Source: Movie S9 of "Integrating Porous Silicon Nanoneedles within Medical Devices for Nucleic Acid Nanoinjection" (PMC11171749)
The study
The authors transfer arrays of porous silicon nanoneedles from silicon wafers onto flexible or transparent materials, including the elastomer polydimethylsiloxane (PDMS), and test how these devices interface with cells and tissue.

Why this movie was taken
Transparent devices allow live imaging of cells on the substrate. This is the control: primary human dermal fibroblasts cultured on a flat PDMS surface without nanoneedles. Companion movies show the same control in bright field and cells on nanoneedles over PDMS. Single panel, fluorescence channel; cells appear green, but the text supplied does not name the dye or reporter. The printed clock runs from 0 to 36 hours; with 37 frames this suggests about one frame per hour. Scale bar 100 µm.

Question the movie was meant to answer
How do the fibroblasts behave on flat PDMS over the recording, in shape, position and number, as a baseline for comparison with cells on nanoneedles?

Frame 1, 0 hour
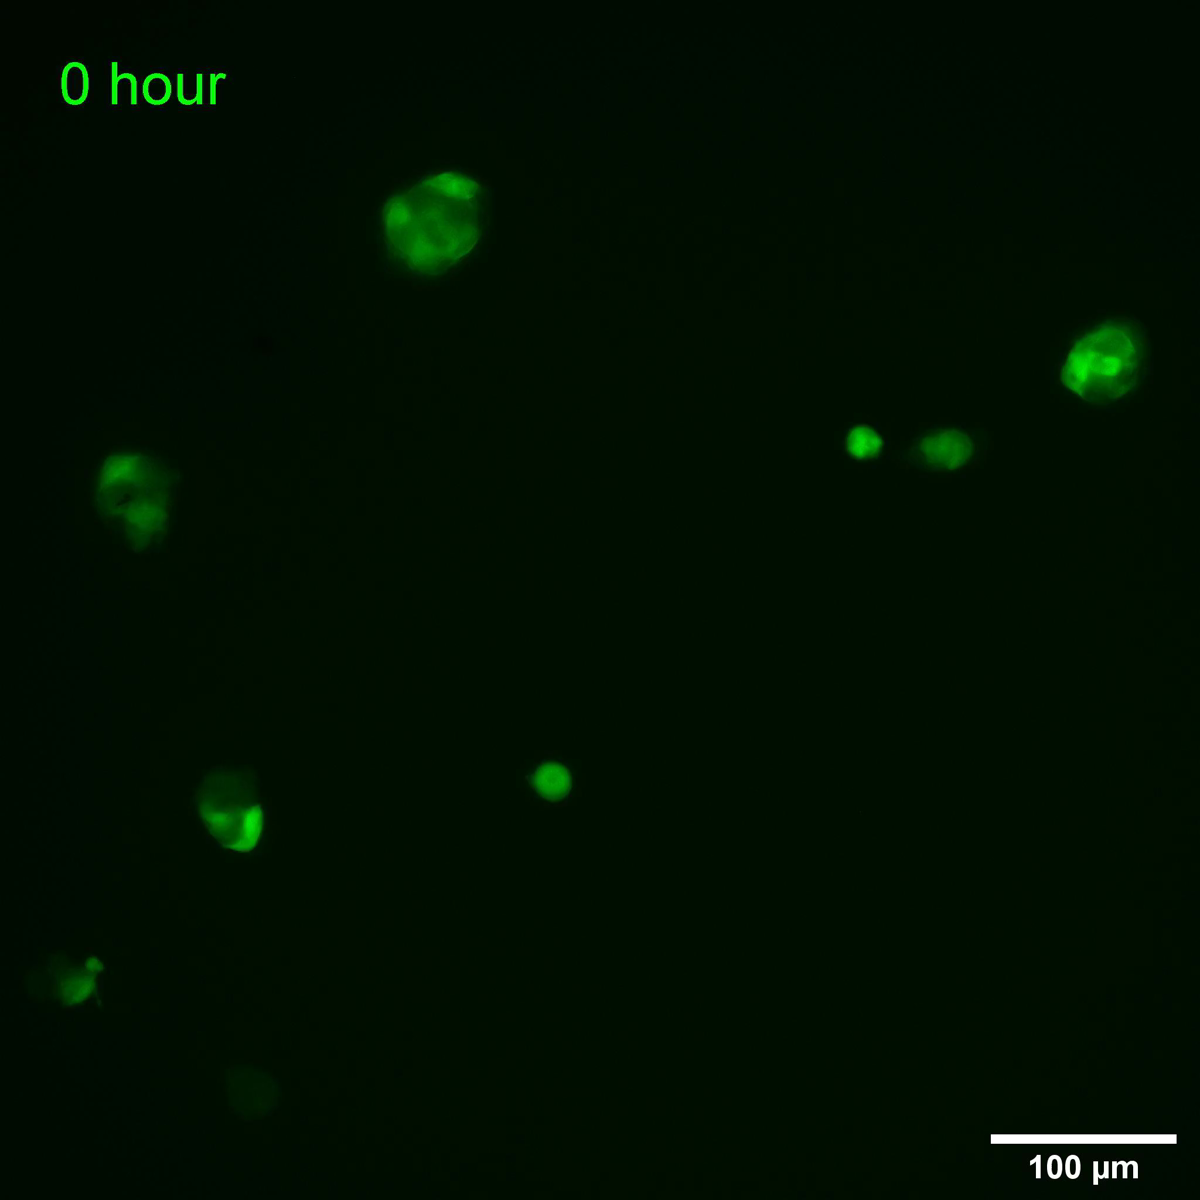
Primary dermal fibroblasts are connective-tissue cells that depend on anchorage. In culture they normally bind adsorbed matrix proteins such as fibronectin through integrins, build focal adhesions and actin stress fibres, and pull themselves into flat, elongated, migrating cells. Silicone elastomers have a low surface energy, and are often coated with protein to help cells attach (PMC6630294), so fibroblasts on flat PDMS may grip weakly and cling to each other instead, through cadherins. Whether this PDMS was treated is not stated. The recording asks which tendency wins over 36 hours, as the baseline for nanoneedles.

At the start, the fibroblasts are compact and almost none has spread. The isolated round cells are about 18–20 µm across, the shape that cortical tension gives a cell with little adhesive pull on it. Their oval neighbour is the exception: a faint fringe at one end, which the companion bright-field movie of the same field shows as a small lamella, suggests that it has begun to grip. Other bodies reach about 40–55 µm and contain patches of differing brightness with curved boundaries, so they are probably aggregates of several cells carrying unequal amounts of label. The body at the edge of the field is also a clump, a dim lobe beside a brighter one with a small bud. A very faint round cell lies near it.

Rounding could mean recent seeding, weak adhesion or poor health; one frame cannot separate these. The label is unnamed and uneven, so brightness alone does not report viability, and faint cells are easily missed.

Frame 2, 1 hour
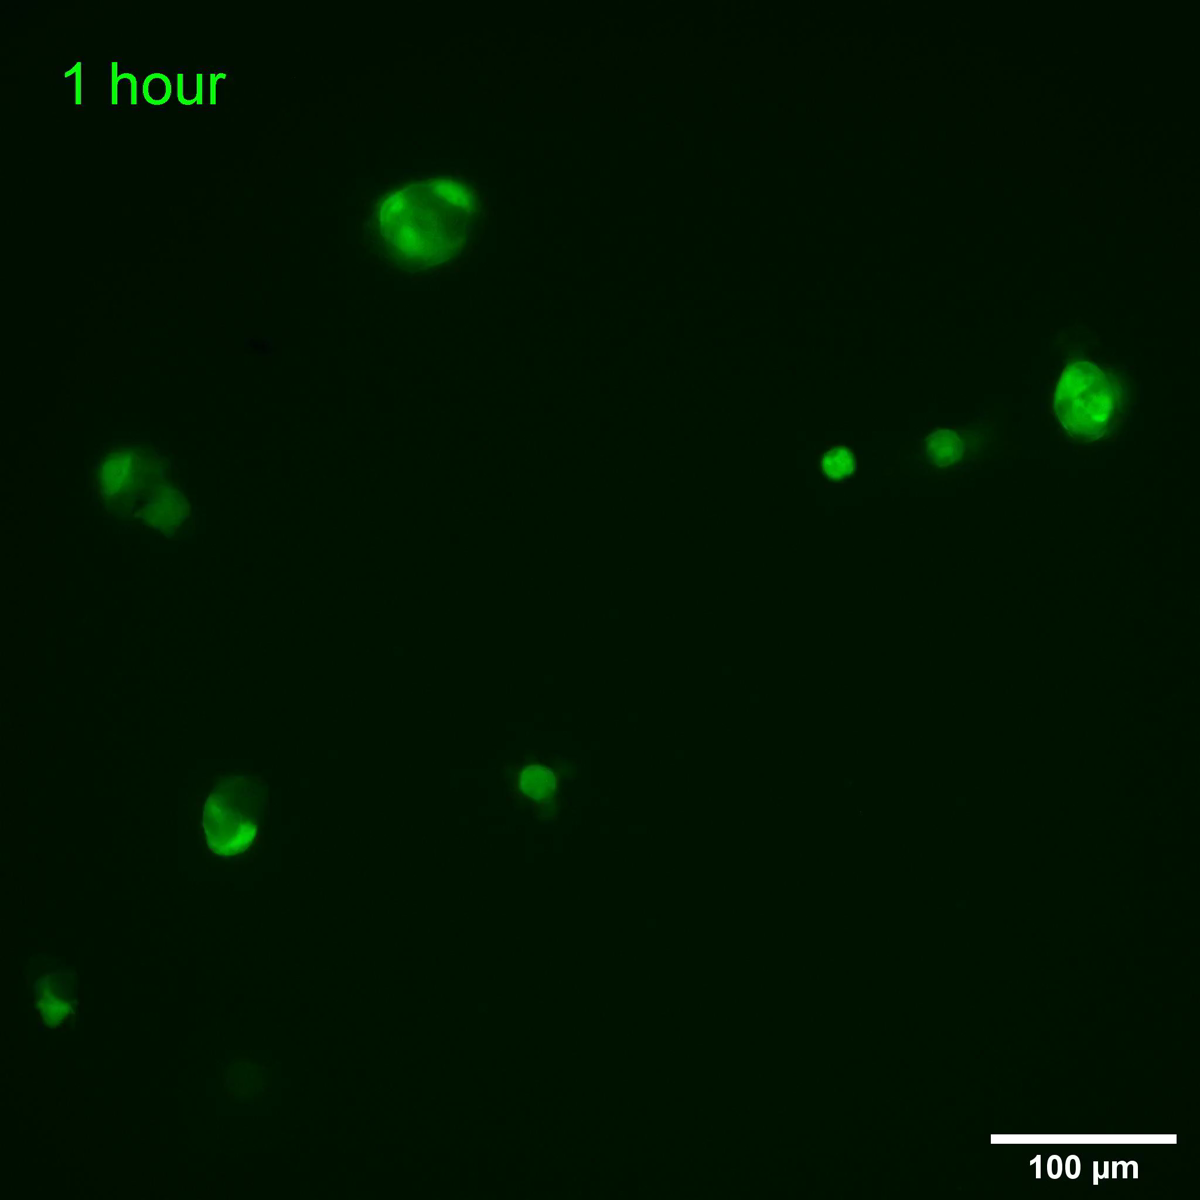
The fibroblasts have started to grip the PDMS: within the first hour some send out thin lamellae while their thick cell bodies stay rounded. The oval cell beside the right-hand aggregate now has a compact bright body inside a faint fan, about 60 µm from edge to edge, and the companion bright-field movie of the same field shows a broad flat lamella around it. Its rounder bright core is therefore the thick middle of a spreading cell, and does not mean that an attachment let go. The solitary mid-field cell has put out short, irregular extensions, and the right-hand aggregate a faint lobe from its rim. Actin polymerisation probably pushes these sheets out, and new integrin adhesions hold them. The label looks faint there because a lamella is thin.

Other bodies still move as loose objects. The isolated bright cell moved about 17 µm and the nearby aggregate about 22 µm, while the spreading cell between them stayed in place, so uniform stage drift cannot explain this. Rolling, nudging by the medium or traction by attached cells in the aggregate could.

The left-hand aggregate shows a dimmer rounded lobe partly separated from a brighter one, supporting the idea that these bodies are several cells. The bud on the edge clump is no longer distinct; its fate is unclear.

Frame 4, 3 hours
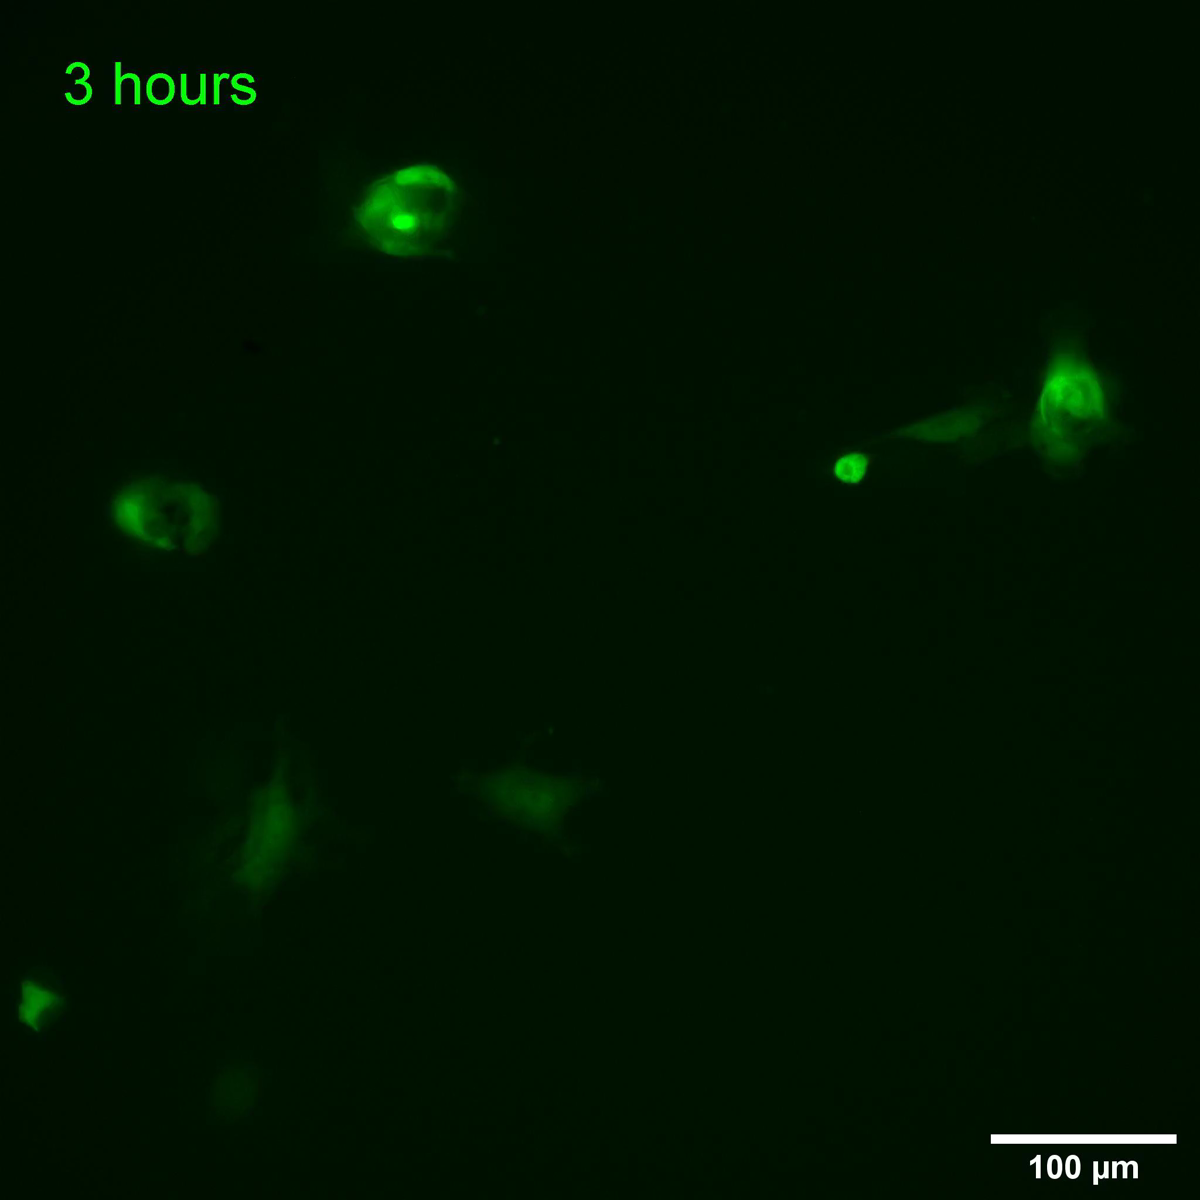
Several fibroblasts have now turned their first lamellae into full spreading, so recent seeding explains their early rounding better than failed adhesion. The mid-field cell put out short protrusions by 2 hours and now spans about 80 µm between several pointed corners. The cell beside the right-hand aggregate carried its lamella into a tapered, spread form, with a labelled body roughly 65 µm long. Actin polymerisation likely pushes the edges out while integrin adhesions, perhaps on adsorbed serum proteins, hold the tips against contraction. The spread cells look dimmer, as expected when the same label sits in a thinner body.

The lower-left two-toned body has opened into a brighter elongated cell about 100 µm long with faint, broader signal beside it, so more than one cell is probably spreading there. The right-hand aggregate sends a skirt outward around its bright core. The top aggregate keeps its compact core but has gained a faint spreading rim. The left one is the least open. Its small dark centre matches an opaque black particle in the companion bright-field movie, so this speck is probably trapped debris and not unlabelled cells. One isolated cell remains small, round and bright, showing that adhesion is uneven.

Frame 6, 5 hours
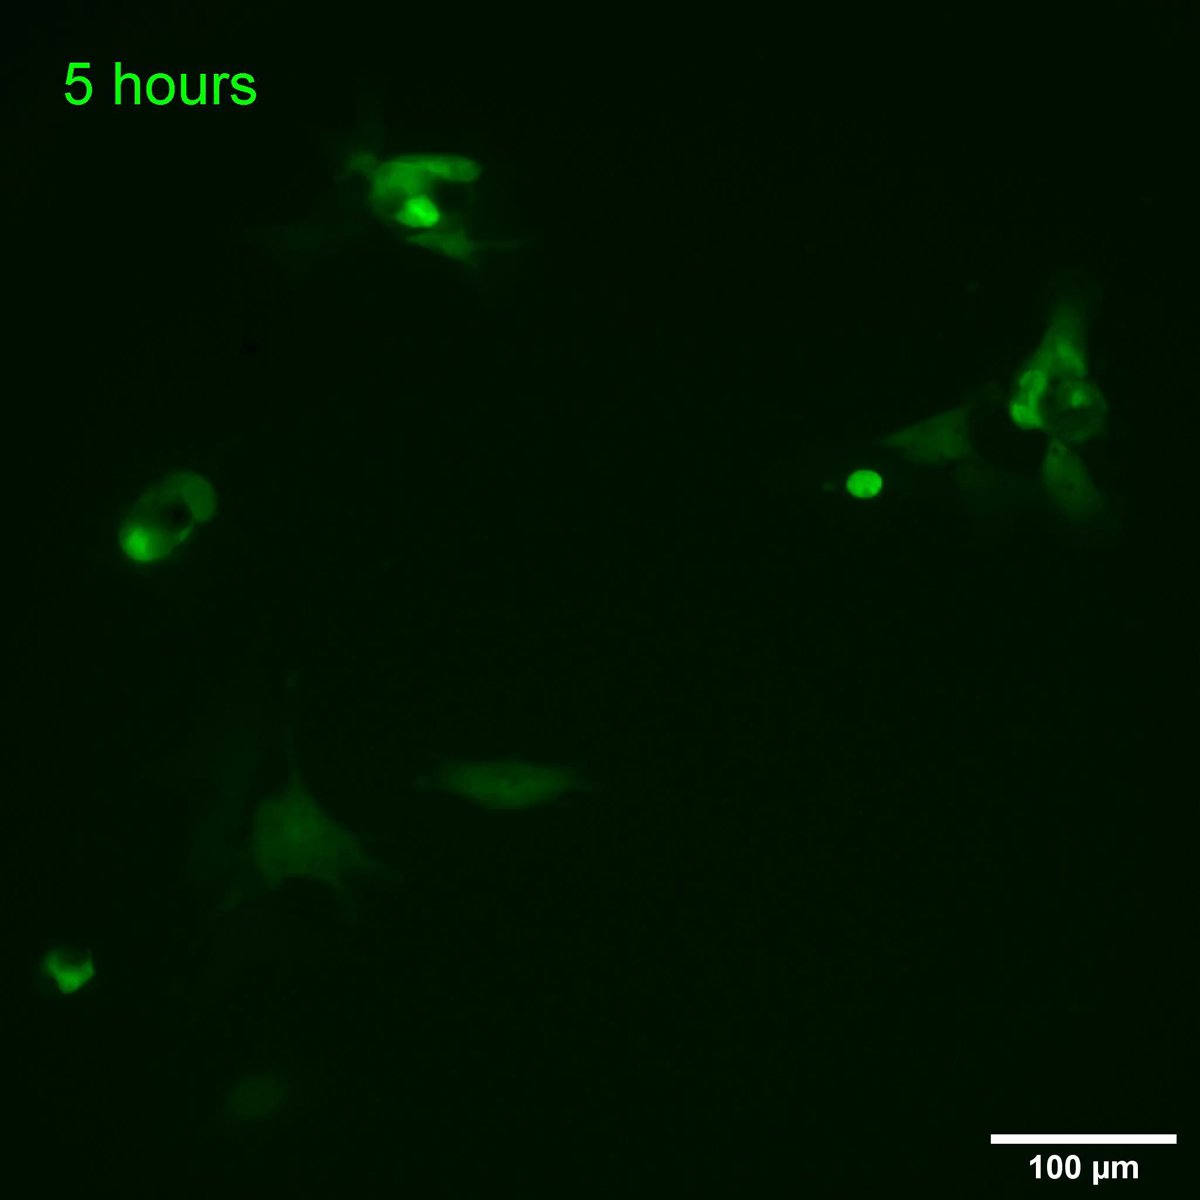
The fibroblasts are leaving their aggregates, as adhesion to the PDMS begins to outcompete cell–cell attachment. By 4 hours the right-hand aggregate had begun to open, and it now resolves into a tapered cell, small bright lobes, a rounded body and a flattening cell below. The top aggregate follows, sending out pointed processes. More cells can be told apart, but this is dispersal of cells already present, with no division seen. The left aggregate's brightly labelled cells stay compact, although the companion bright-field movie shows faint, thin cells already reaching out from beneath them, so the label understates how far it has opened.

The spread cells are already remodelling. The mid-field cell has exchanged its several corners for a spindle about 95 µm long, probably by releasing side adhesions while actomyosin tension aligns along the remaining axis. The lower-left body is a small group: a brighter cell, its edge bowed inward between anchored tips as expected under contraction, lies over or beside fainter spread cells above-left and below.

The isolated bright cell stays round. In bright field it now rests on a flat, faint cell, so it may lack contact with the PDMS itself. The small body at the edge shifted about 23 µm without flattening; delayed adhesion or poor health could explain that.

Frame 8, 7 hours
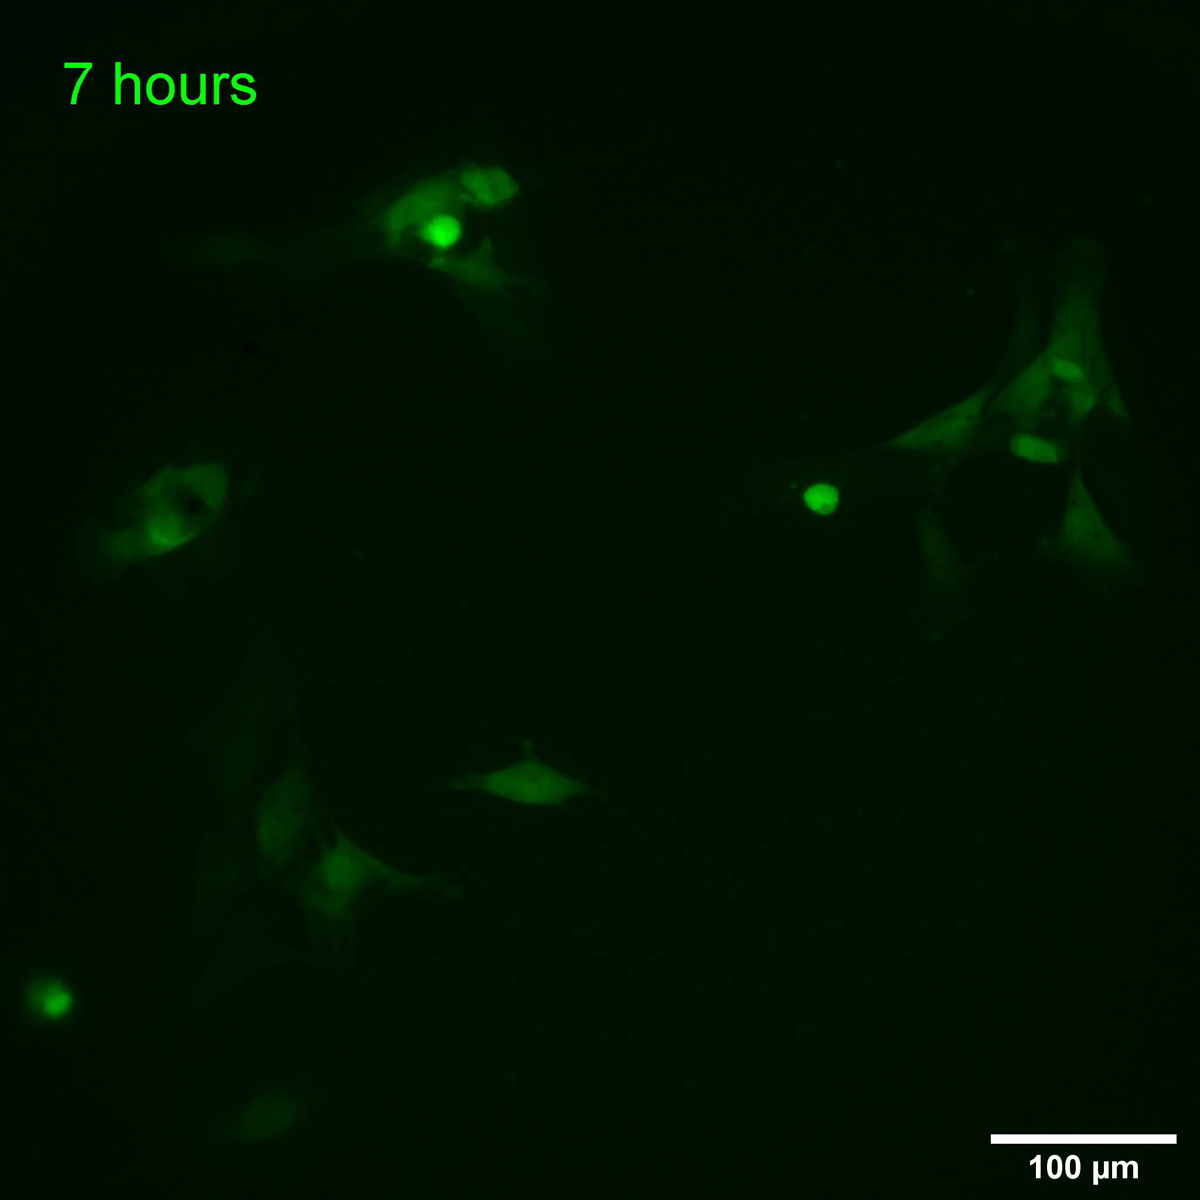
The fibroblasts' grip on the PDMS keeps winning over their grip on each other, and the last compact aggregate now opens visibly. Between 6 and 7 hours the labelled cells of the left aggregate pushed a thin skirt outward, and its bright lobe dimmed as they flattened, following fainter cells that had already spread from its base. The right-hand group has become a loose network of tapered cells, with a faint spindle separating below it, while the top group sends a faint process about 100 µm outward.

In the lower-left group, two brighter cells that overlapped at 6 hours are sliding apart, and no mitotic rounding was seen between, so these are neighbours separating and not daughters.

The mid-field spindle stretched to about 115 µm, then shortened to about 80 µm, thickened and raised a side process. Probably an end adhesion slipped under actomyosin tension, letting it probe a new direction.

The isolated bright cell stayed round yet moved about 24 µm away from the right-hand group. Faint signal extends beneath and beyond it, and the companion bright-field movie shows it lying on a flat cell that reaches out of the group, so it is probably being carried by that cell.

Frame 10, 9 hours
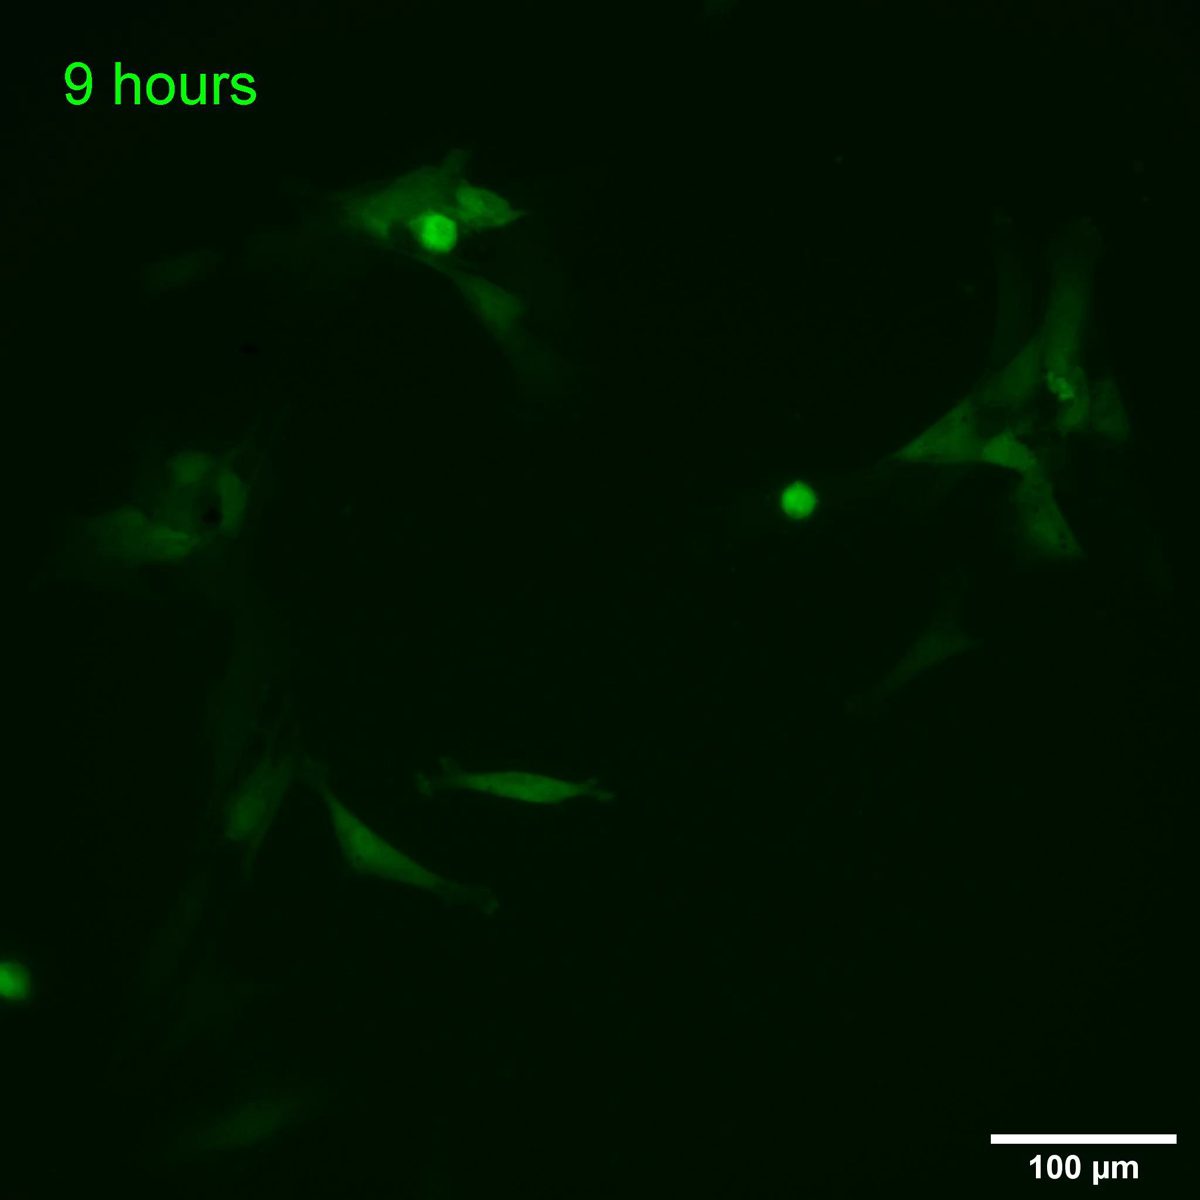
The fibroblasts have moved from spreading into polarised migration, with cells separating from neighbours and crawling along one main axis. The brighter lower-left cell pulled clear of its dimmer partner by 8 hours and is now a spindle about 125 µm long with a broadened tip, which supports the two-cell reading. The mid-field cell kept its side process until 8 hours, then lost it and lengthened to about 100 µm with small spread ends. Adhesions at the tips are probably holding while actomyosin tension draws in unsupported sides.

The faint spindle below the right-hand group travelled about 55 µm, and the left aggregate is opening into separate lobes. The top group's faint "process" now looks more like a thin separate cell, because its thickest part moved outward about 30 µm.

In the right-hand group, one bright oval body flattened into an angular cell, but another became a granular cluster: possibly a dying cell fragmenting, or label in vesicles. The two isolated round cells shifted without flattening, and one is leaving the field.

